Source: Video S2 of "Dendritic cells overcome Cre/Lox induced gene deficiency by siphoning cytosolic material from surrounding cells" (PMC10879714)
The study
The authors ask whether and how dendritic cells (DCs) take up cytosolic material, such as RNA and protein, from live cells around them, using co-cultures of DCs with dye-labelled donor cells.

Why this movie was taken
It is one of several live confocal time-lapses made to look at the physical interaction between the two cell types. Green cells are MutuDC1, a mouse DC line expressing GFP. Magenta cells are the donors, according to the text COCA mouse keratinocytes; the magenta is most likely SYTO62, a far-red nucleic acid dye loaded into donors before mixing, though the colour key is not given for this movie. Grey appears to be transmitted light. Single panel, one field, no inhibitor mentioned. Cultures were imaged in chamber slides at 37°C and 5% CO2. There are 153 frames; frame interval, total duration and scale are not stated.

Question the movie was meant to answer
How do the DCs behave around the labelled donor cells, and what physical contact, if any, occurs between them over time?

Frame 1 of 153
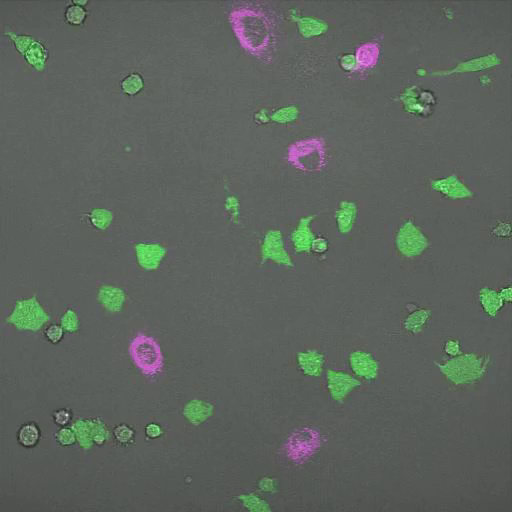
Two cell types share this dish: MutuDC1 dendritic cells, filled with GFP, and a few larger donor cells, probably COCA keratinocytes, carrying a preloaded dye. DCs sample their surroundings by extending actin-driven protrusions, and they are known to engulf debris and fluid. The experiment asks whether they also draw cytosolic RNA or protein from living neighbours, which might require close membrane contact.

At the start, the DCs far outnumber the donors and most are not touching one. Many have spread, with angular edges or short spikes, and one near the upper edge trails a long, thin process, so these cells are adherent and probably motile. Others are round and refractile with weaker GFP; they may be poorly attached, dividing or dying. The donors are spread and hold their dye around a darker nucleus, which argues for intact cells. If the dye is SYTO62, this pattern suggests mostly cytoplasmic RNA-rich or organelle staining, though such dyes can also label nuclei.

Only one clear pairing exists: a small, rounded DC pressed against the compact donor near the top. A single frame cannot tell active engagement from chance settling. This DC already gives more signal in the dye's channel than the other round DCs, which could mean overlap with the donor's dim fringe or uptake before imaging began; no other DC shows obvious donor dye.

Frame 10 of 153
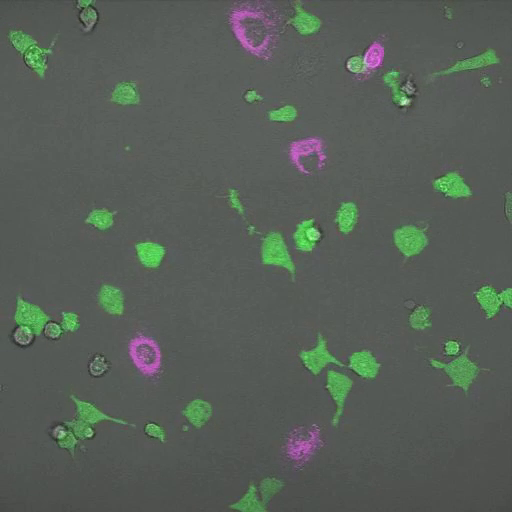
The DCs are actively remodelling their cytoskeleton while the donors stay almost in place. A round DC in the upper left has flattened into an angular cell, so at least some of the round cells noted earlier were viable and still attaching. Other DCs put out or pull in processes: one in the lower-left cluster grows a long arm, a triangular one stretches a tail, and the elongated DC near the upper edge has withdrawn its bulbous tip. Actin-driven protrusion and actomyosin contraction probably drive this. Two weakly fluorescent round cells travel from the lower left, one stopping against a spread DC; they could be crawling or drifting.

The DC paired with the compact donor remains attached as both shift slightly, which favours adhesion over a passing touch. A second DC points thin filaments at the edge of the large upper donor, though contact is unresolved. Elsewhere a DC overlaps a round GFP-positive body, which could be engulfment or simple stacking. The compact donor's partner keeps its signal in the dye's channel, still explainable by overlap; no other DC shows donor dye.

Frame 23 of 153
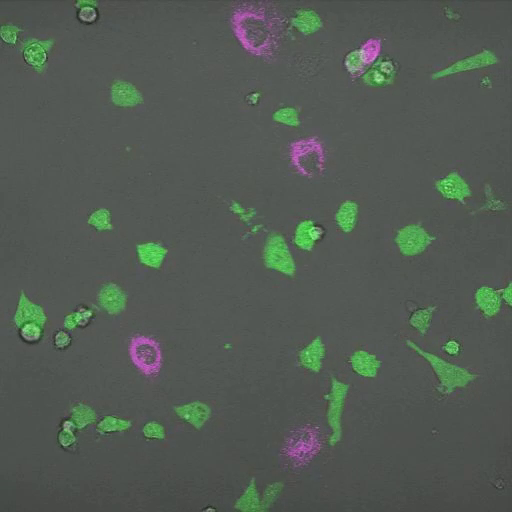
The DCs are now making their closest approaches to donors, by crawling as well as by extending processes. The clustered DCs beside the compact donor move toward it and spread against its lower side, so it is now flanked by GFP-positive cells, with the original partner still attached. The newcomers contain or overlie round bodies, possibly phagosomes or stacked cells. The pale overlap at the donor boundary fits close apposition or layering and does not show dye transfer.

Near the lowest donor, a DC lengthens its tail into a blunt foot beside the donor's edge, though membrane contact is unresolved. Chance searching could explain this, since DCs far from donors do similar things: a star-shaped one polarises, sending out a long arm that later thins as its body broadens, and the lower-left DC draws its body along its arm and leaves its cluster. The DC near the large upper donor pulls in its thick process but keeps renewing hair-thin filaments that reach the donor's edge at frames 22–23. The donors stay nearly stationary and keep their dye, with none clearly inside a DC.

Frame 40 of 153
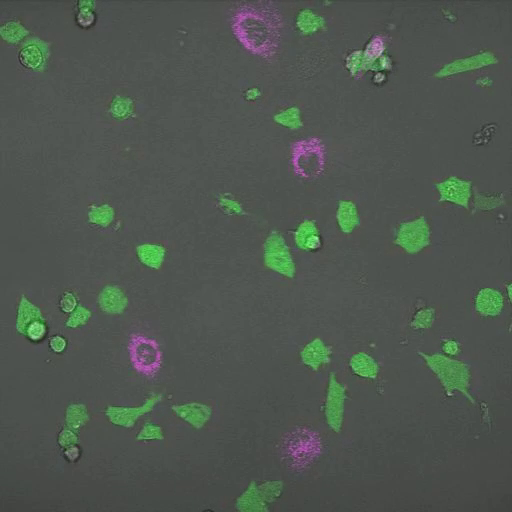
The DCs are probing by cycles of protrusion and retraction, and most approaches to donors stay brief. The DC with a foot beside the lowest donor sends a fine thread to the donor's edge around frames 25–26, then from about frame 29 draws the foot in and shortens into a compact spindle, so no lasting attachment formed. The DC near the large upper donor also pulls in its filaments and rounds. Below the left-hand donor, a DC first ruffles along one edge, then steadily pushes out an arm with a broadening tip. It ends near the donor with a visible gap, so local actin assembly could be guided or random. The star-shaped DC, far from donors, pulls in its long arm and sends a new process out the opposite side.

The compact donor is the exception: the newcomers briefly round up, then from about frame 34 a GFP-positive sheet spreads across the donor's lower half and joins the original partner. The donor's visible dye shrinks and looks paler, most simply because a DC now covers it, though contraction or stress is possible. Round bodies now sit outside the cluster, so stacked or loosely attached cells explain them better than phagosomes. Dye-channel signal in the partner still fits layering.

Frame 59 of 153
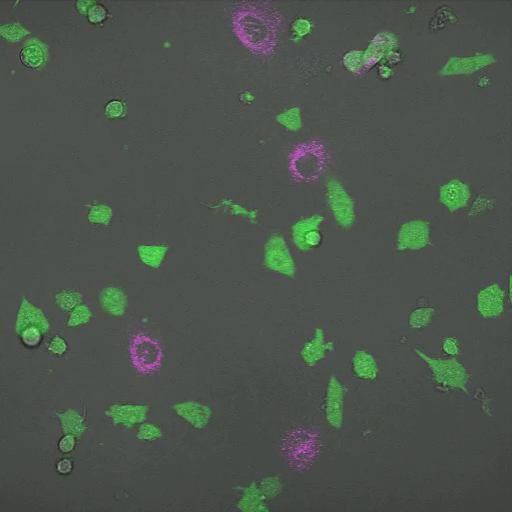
The central donor now draws the clearest directed-looking approach so far. A DC below it pushes out a narrow protrusion, then elongates and moves its body along that axis within roughly ten frames, before holding its tip beside the donor's edge. Actin-driven extension followed by contractile advance would explain this sequence, and a local donor cue is possible. A triangular DC above the same donor extends a short process but soon withdraws it. The DC below the left-hand donor also retracts its broad arm, so that approach ends without stable contact.

Around the compact donor, GFP now covers much of the dyed area, leaving donor dye most distinct along a diagonal band. A DC has probably spread over or under the donor; overlap alone cannot establish engulfment or transfer. Covering therefore remains the simplest cause of the donor's dimming.

Away from donors, some round cells flatten while others round up. One thin, ragged DC, beaded since early in the movie, sends out and pulls back broken-looking threads, as expected if fine processes turn over and slip out of the focal plane.

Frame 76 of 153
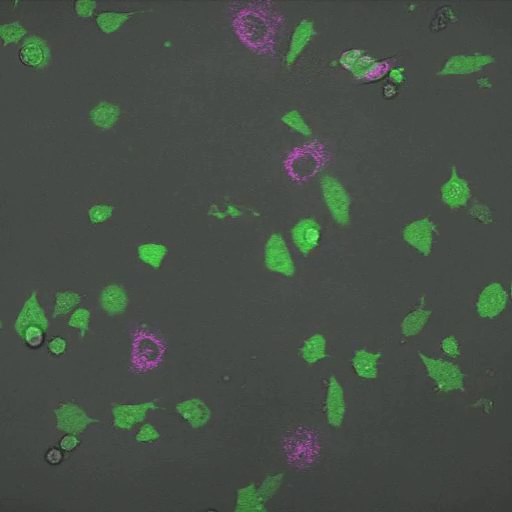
The compact donor has kept its dye. Early in this interval the DCs and donor shift relative to each other, and a well-stained oval reappears beside the GFP-positive cells and stays there. This favours covering, not dye loss or completed engulfment, as the cause of the earlier dimming. The adjoining DCs remain attached, and parts of them now clear of the oval carry dye-channel signal well above that of the other DCs. Donor material taken up, or a thin donor layer over or under them, could explain it.

The central donor now has DCs on two sides. The lower one holds its tip at the donor's edge throughout, while the triangular DC narrows and renews its protrusion toward the donor over the last few frames. A shared cue or repeated random probing could explain this.

Beside the large upper donor, a rounded DC spreads and then elongates into a spindle, still with a gap. Rounded DCs far away flatten too, so donor contact is not required. One central DC keeps its round GFP-positive body as it changes shape; the body's refractile rim stands proud of the flat DC, so a stacked cell is at least as likely as an internalised one.

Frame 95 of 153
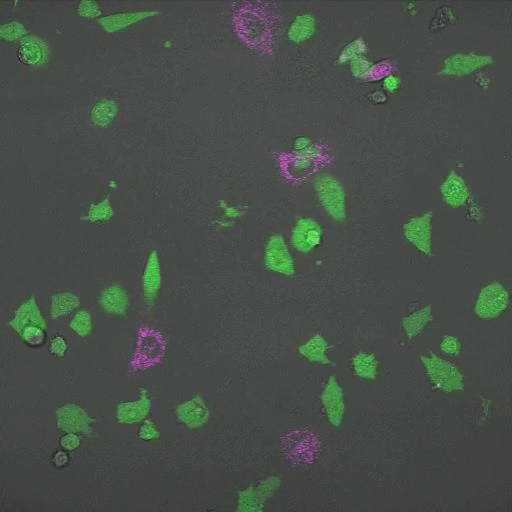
The triangular DC above the central donor turns its probing into the most extensive contact with this donor so far. Within about three frames it contracts to a rounded body at the donor's edge, then GFP-positive patches spread over the donor's upper rim and, by the end, onto its nuclear region. The DC is probably advancing thin, actin-driven lamellae above or beneath the donor; patchy overlap does not show fusion or uptake. The donor's dyed area widens to one side but stays bright, so it is reshaping, perhaps pulled by the DC, without obvious dye loss. The lower DC keeps its tip beside it.

A second DC repeats the extend-then-advance sequence toward the left-hand donor: it pushes out a foot, elongates into a spindle and sends a faint, thin extension almost to the donor's top. Guidance by a donor cue now looks more plausible, though a DC near the large upper donor simply shortens and broadens without contact.

At the compact donor, the attached DCs stretch away from the dyed oval yet keep dye-channel signal several times that of any typical DC here. Simple overlap with the oval explains this less well, but a thin donor sheet above or below them remains possible, so transfer is not established.

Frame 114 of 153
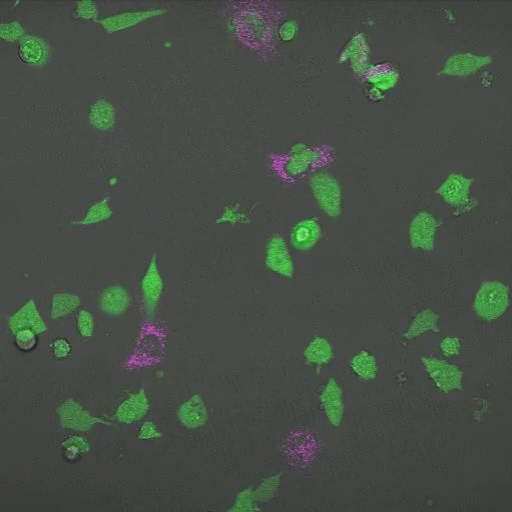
The DC beside the large upper donor begins to move across it. GFP appears faintly in the donor's nuclear region from about frame 100 and strengthens, and around frames 110–114 a faint patch shows beyond the donor's far edge, while the body at the near rim loses more than half its area. A thin, actin-driven sheet probably runs over or under the donor ahead of the body.

The DC above the central donor consolidates its contact: its separate GFP patches join within about ten frames into one broad lobe across the donor's nuclear region, then hold. Donor dye remains on both flanks, so this looks like stable spreading over or under an intact cell, not engulfment.

At the compact donor, the small, bright GFP-positive body beside it proves to be capable of spreading. Over only a few frames it widens into a dome across the donor's lower half, leaving dye as a cap above. Covering again probably explains the smaller dyed area, though compression is possible.

The DC above the left-hand donor keeps its tail extended, and the donor's upper edge now meets it, so both cells may contribute to contact. Far from donors, a DC extends and withdraws a broad protrusion, and the ragged DC sends out long threads and retracts them. Transfer remains unproven.

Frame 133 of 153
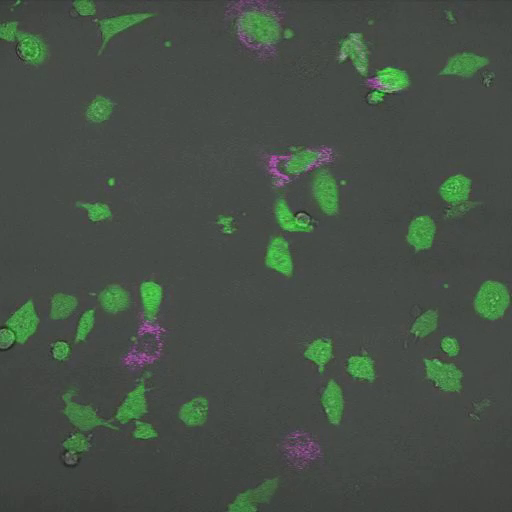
The DCs increasingly settle onto donors instead of only touching their edges. At the large upper donor, the DC steadily transfers its bulk from the rim to the nuclear region: GFP there rises through about frame 131 while the outside body shrinks to a small knob. The DC above the central donor does the same, its remaining bulge at the upper rim dwindling to a bead. Donor dye still flanks or rings both, so spreading over or under an intact cell fits better than the DC engulfing the donor; the donor enclosing the DC is also possible.

A third DC now heads for the central donor: it sends out a long, bulb-tipped process, then its body follows, while the donor's lower edge reaches toward it and a small patch of mixed GFP and dye appears there by frame 133. A guidance cue is plausible. The round body this DC carried is left at its rear as a refractile, cell-sized sphere, which favours stacking over internalisation.

Above the left-hand donor, the DC retracts its far tail but keeps its donor-side contact, as expected if adhesion is stronger there. GFP covers more of the compact donor, shrinking visible dye to a side tip; covering, compression and partial engulfment remain possible, and transfer is unproven.

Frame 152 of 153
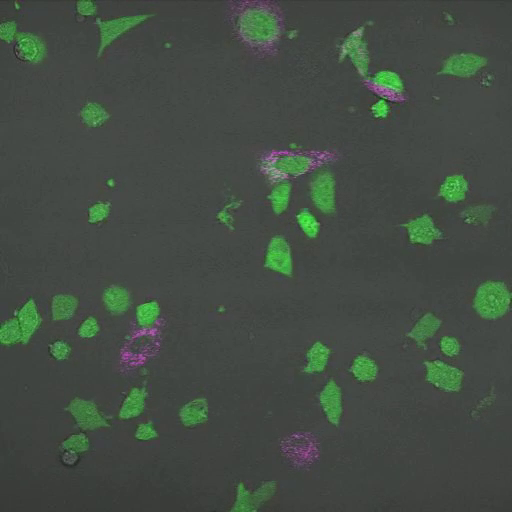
The third DC completes its approach by contracting its rear and bringing its body to the central donor. The pale, mixed GFP and dye signal at the donor's lower flank becomes plain from about frame 139 and broadens, probably because a thin lamella, from this DC or from the one already on the donor, spreads over or under it. One image plane cannot separate that layering from dye transfer. The round body the third DC carried detaches, flattens and becomes a GFP-positive spindle, so it was a living, stacked cell.

The DC above the left-hand donor shortens steadily against the donor's edge, as expected if actomyosin pulls the body toward its stronger adhesion. At the compact donor, dye re-emerges as a broad band beneath the DC by about frame 141, again arguing against completed engulfment. The other DC lying against this donor, now joined to it only at a narrow tip, keeps clear dye-channel signal through its body, so it may hold donor material or lie with a thin piece of donor.

Dye still rings the GFP at the large and central donors, so either cell could partly enclose the other. Overall, DCs form lasting contacts with several apparently intact donors, but cytosolic uptake remains undemonstrated here.

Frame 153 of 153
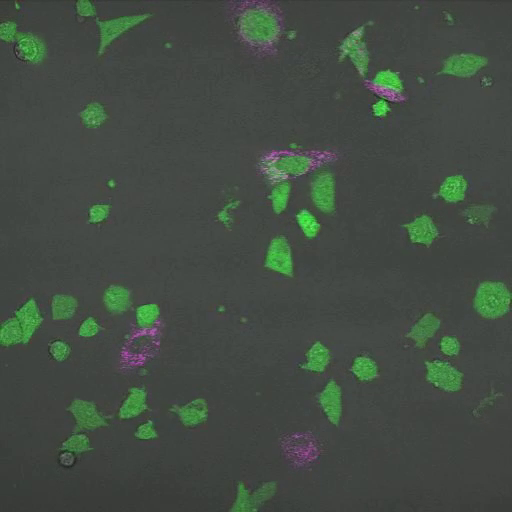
The donor contacts hold over this single step, while DCs elsewhere remodel their edges, as expected if small protrusions turn over faster than established adhesions. The DC below the left-hand donor loses most of the thin process that pointed to a small GFP-positive body at the donor's lower edge, and the body stays behind. The process appeared only within the last two frames, whereas the body has lain near that edge for tens of frames, so the body is not the tip of this process; it could be an old shed fragment or a separate particle. The thread may also have left the focal plane. A DC nearby, not touching any donor, pushes out a short, ragged process toward that side, so such probing still does not require donor contact.

The DCs at the compact, central, left-hand and large upper donors keep their positions, and donor dye keeps its distribution. The lowest donor remains uncontacted. The movie therefore ends with persistent, selective-looking attachment. Completed engulfment is not shown, and one DC's dye-channel signal at the compact donor is suggestive but does not prove transfer.

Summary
The MutuDC1 dendritic cells search by repeated protrusion and retraction, probably driven by actin assembly and actomyosin contraction, while the dyed donors move little. One DC already adheres to the compact donor at frame 1. Most other approaches up to about frame 50 are brief, and DCs far from donors behave similarly. Later contacts last longer. At the central donor, one DC advances and holds its tip at the edge from about frame 53, a second spreads across the nuclear region between frames 76 and 114, and a third arrives between frames 124 and 152. A DC reaches the left-hand donor by about frame 114, keeps that contact and shortens against it. At the large upper donor, GFP enters the nuclear region from about frame 100, and the DC's bulk follows gradually until about frame 131, leaving a small knob outside. GFP repeatedly covers and uncovers the compact donor's dye, which argues against completed engulfment. By frame 153 four of the five donors have lasting DC contacts and the lowest has none. All five still hold dye, but it fades throughout: the uncontacted lowest donor loses about 45% of its signal and the left-hand donor about 53%, mostly before its DC arrives. Bleaching or dye leakage, not contact, probably accounts for most of this.

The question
The movie answers partly. It shows DCs actively probing, crawling to donors and forming sustained close contacts while the donors remain spread or dye-filled: compare frames 1, 76, 133 and 153. It shows extensive GFP–donor overlap at the central, compact and large upper donors. It cannot show whether the membranes touch, which cell lies above, or whether either encloses the other, because there is one image plane. Five donors and no donor-free control also leave attraction versus chance encounter open. It does not demonstrate cytosolic transfer, and the general fading would hide small losses from donors. Earlier Langerhans-cell work found that a 0.4 μm membrane blocked RNA transfer from keratinocytes, so contacts like these are where transfer would be expected (PMC9647004).

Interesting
1. GFP-positive cell material attached to the compact donor carries dye-channel signal from frame 1 to the end. From frame 73 it is about 17–23 grey levels above background, against 2–3 in the median DC, and it persists when most of the cell lies away from the donor's dye. Transmitted-light texture alone does not explain it, because other round, refractile DCs read lower. Uptake, possibly before imaging, or a thin donor layer would. Confidence is moderate that dye signal is there and low that it was transferred. Separate channels, z-stacks and undyed donors would test it.

2. At the large upper and central donors, DCs move almost wholly into the nuclear region, ringed by dye, each leaving a small GFP-positive bead outside. The DC could lie above or beneath the donor, or the donor could be enclosing the DC. Active cell-in-cell invasion in carcinoma cells depends on RhoA and actin (PMC4091095). The position is clear; the topology is unknown. Membrane labels with z-stacks, then Arp2/3 or ROCK inhibitors, would help.

3. The central donor gains three DCs, but the lowest, whose dye lacks a clear dark nucleus, receives only one brief foot and thread before frame 30. Donors might differ in state or released cues. Confidence is low with five donors. Viability markers, tracking against randomised positions and chemoattractant-receptor blockade would test this.

